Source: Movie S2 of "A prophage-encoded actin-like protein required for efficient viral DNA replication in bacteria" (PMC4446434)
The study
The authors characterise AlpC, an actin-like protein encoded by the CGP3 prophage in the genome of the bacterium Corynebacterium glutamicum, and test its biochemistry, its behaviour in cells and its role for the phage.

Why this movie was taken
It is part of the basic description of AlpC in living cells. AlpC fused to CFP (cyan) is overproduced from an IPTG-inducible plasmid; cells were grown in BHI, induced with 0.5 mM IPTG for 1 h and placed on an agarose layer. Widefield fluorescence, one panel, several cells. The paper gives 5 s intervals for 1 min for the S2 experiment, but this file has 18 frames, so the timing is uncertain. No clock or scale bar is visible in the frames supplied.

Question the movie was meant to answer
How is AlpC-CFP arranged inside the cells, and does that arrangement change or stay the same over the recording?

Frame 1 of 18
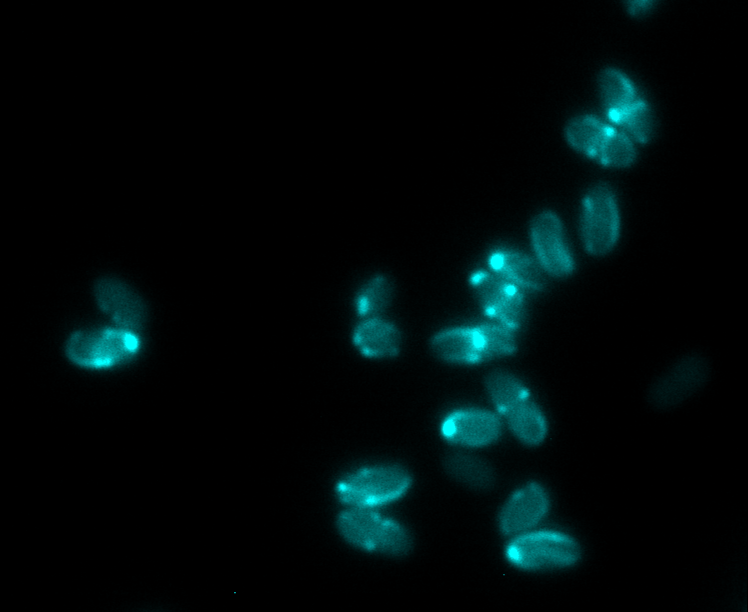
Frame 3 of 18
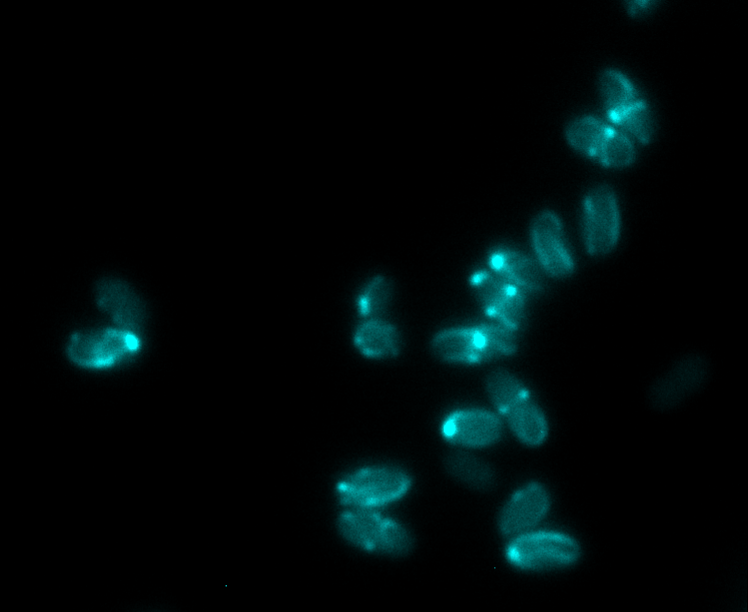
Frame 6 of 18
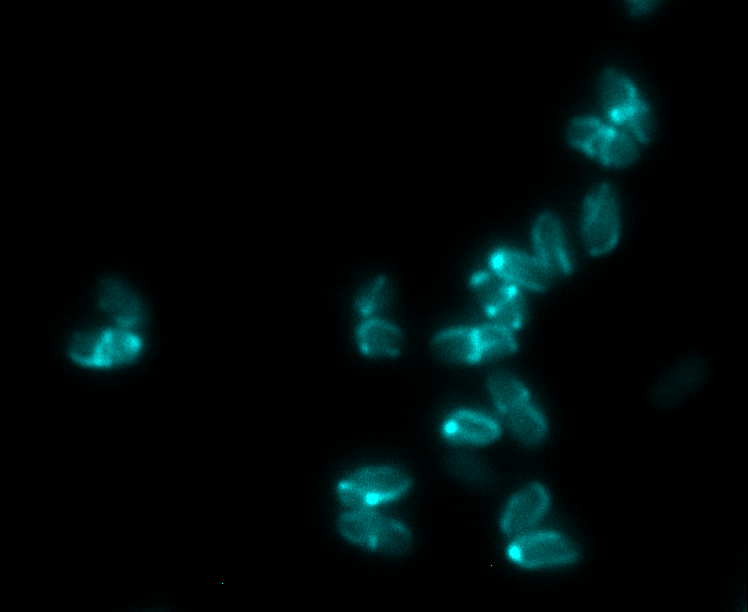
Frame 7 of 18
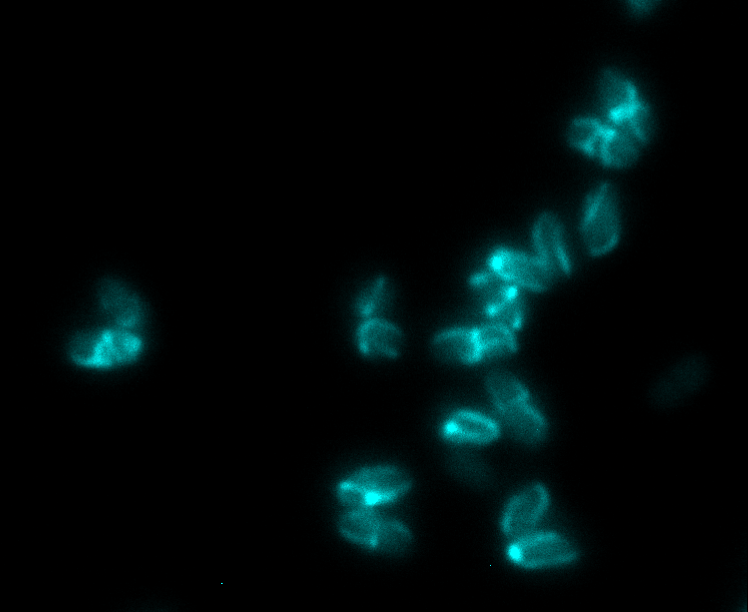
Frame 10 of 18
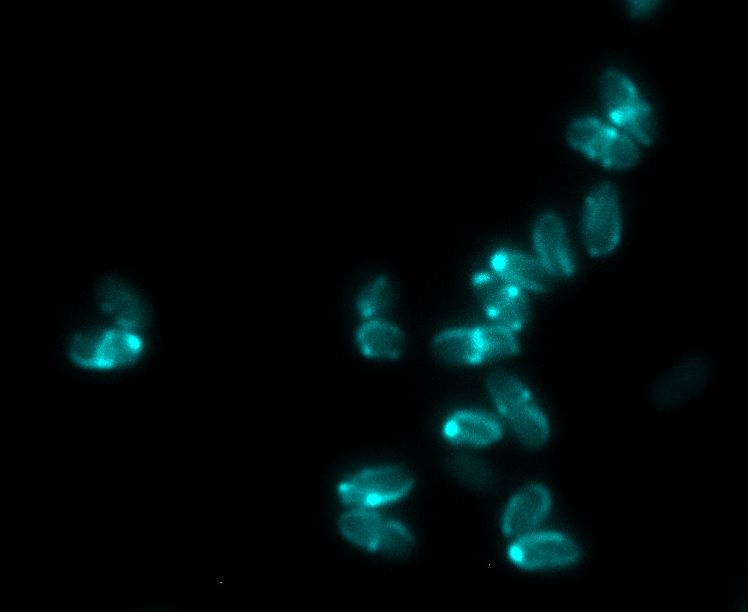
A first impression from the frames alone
Apparent filament dynamics follow a shared sawtooth: drift, step back, same drift again. Seen: separate cells change in step over frames 1-5, switch together to another arrangement at frame 6, then drift back so that frame 13 resembles frame 1 and frame 18 resembles frame 5. Inference: a focal plane that drifts, is reset and drifts again explains this far better than polymer remodelling and restoring itself in every cell. If this is the wild-type time lapse described as showing dynamic filaments, most of the visible change would not be evidence of dynamics. The movie would instead act as an unintended, repeated focal scan showing a layout that lasts for at least 12-13 frames.

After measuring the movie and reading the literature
Moving phage filaments mostly reflect shifting focus
In a published movie said to show prophage actin-like filaments moving inside bacteria, all 13 cell regions measured jump at the same frame and then drift back towards their starting pattern, so most of the visible change, though not provably all of it, is best explained by the microscope's focus drifting and being reset.

AlpC is an actin-like protein carried by a prophage of Corynebacterium glutamicum. This movie, Movie S2, underlies the statement that its filaments are dynamic in cells. The first reader suspected a focal plane that drifts, jumps and drifts again. That reading holds for most of the change, with one limit: the test that would settle it, the recorded Z position, is not in the file.

In 13 of 13 regions (cells or small clusters) the largest change between neighbouring frames is the same one, frame 5 to 6. The patterns then run back: frame 13 resembles frame 1 (median r 0.989) and frames 17-18 resemble frame 5 (0.992). Neighbouring frames reach 0.995; the jump falls to 0.901. A partner frame chosen only from the other regions recovers a median 97% of the lost similarity, and a small step back at frame 16 is shared by 7 of 7 areas. Independent filaments have no ordinary reason to do this.

The order of frames is genuine. Hot pixels fixed to the camera slide smoothly and slow down, with no jump at frame 6, so the step is not lateral. The paper's Z-stack shows similar changes with depth alone.

The return is not exact, and this speaks against a strict reading. Depth explains at least 82% of the difference in every region, but the remainder exceeds the model's own error in 13 of 13. It equals a bend of roughly 2-4 pixels. Bleaching, imperfect depth matching and slow real rearrangement could all cause it; I could not separate them. Nor did a sharpness score show the sawtooth.

The same frames are published. Figure 3D shows a cell from this field; its 0-60 s panels are frames 1-13. The change at 25 s is the field-wide jump, and the 60 s panel returns towards the first. The text reads the changes as filaments moving along the membrane or curling inwards; searches found no mention of focus. The D301A movie was steady in 9 of 9 regions, but its foci are less sensitive to focus, so the comparison is not focus-matched. This does not show that the two proteins behave alike.

FRAP with a fixed control separately supports AlpC turnover, which need not move the layout. The authors report no dynamic instability, and their 2017 paper, the nearest I opened, says AlpC likely does not treadmill. I found no published re-examination of this movie. The finding is an imaging artefact that limits one figure panel; it does not overturn AlpC turnover.

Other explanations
1. Polymer remodelling as the MAIN cause (3%). Against: 13 of 13 regions jump together and return towards earlier images. For: FRAP recovery, but turnover need not change layout.
2. Focus step PLUS modest real remodelling: open, roughly even odds. For: excess residual in 13 of 13 regions. Against: bleaching and imperfect depth matching would give the same.
3. Shared physical response of all cells, such as a light shock (2%). Explains synchrony, but not the ordered return.
4. Splice, reordering or Z-stack (about 1%): against it are hot-pixel drift and overall bleaching and Fig. 3D's labels 0-60 s mapping in order to frames 1-13.
5. Lateral drift or misregistration as main cause (1%): the jump survives local re-registration.
6. Tilt or slip of the sample rather than the objective: not separable, same consequence.

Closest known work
PMC4446434 (source, opened by passages and figures): same movie and same cell, read as filament dynamics; no focus explanation found. It says dynamic instability was not observed.
PMC5539076 (Forde 2017, same group, opened by passages): nearest later paper. It repeats that AlpC forms dynamic filaments and says AlpC shows no dynamic instability and likely does not treadmill; no re-analysis of Movie S2 in the passages read. What is left as new: only that Movie S2 and Fig. 3D contain a field-wide step and return.
PMC4911067 (pSK41 ParM) and PMC5943362 (focus control): seen only as search openings, not opened. Focus drift in time lapse is a well-known general artefact.

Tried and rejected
- Splice, reordering or Z-stack: rejected.
- Misregistration as the cause: rejected.
- Claim that the layout is 'nearly unchanged' and that wild type may equal D301A: withdrawn after the depth model left excess residual in 13 of 13 regions.
- First bend control was spoiled by residual misregistration; redone in checks. A check applied the bend on top of the existing difference, so a check is the fairer version.
- First segmentation failed; first kymograph was of the wrong cell, redone.
- Laplacian sharpness showed no clear sawtooth: it does not support the focus reading; cells with structure at every depth may explain that.
- S3 as a control: steady, but foci and diffuse signal are less sensitive to focus.

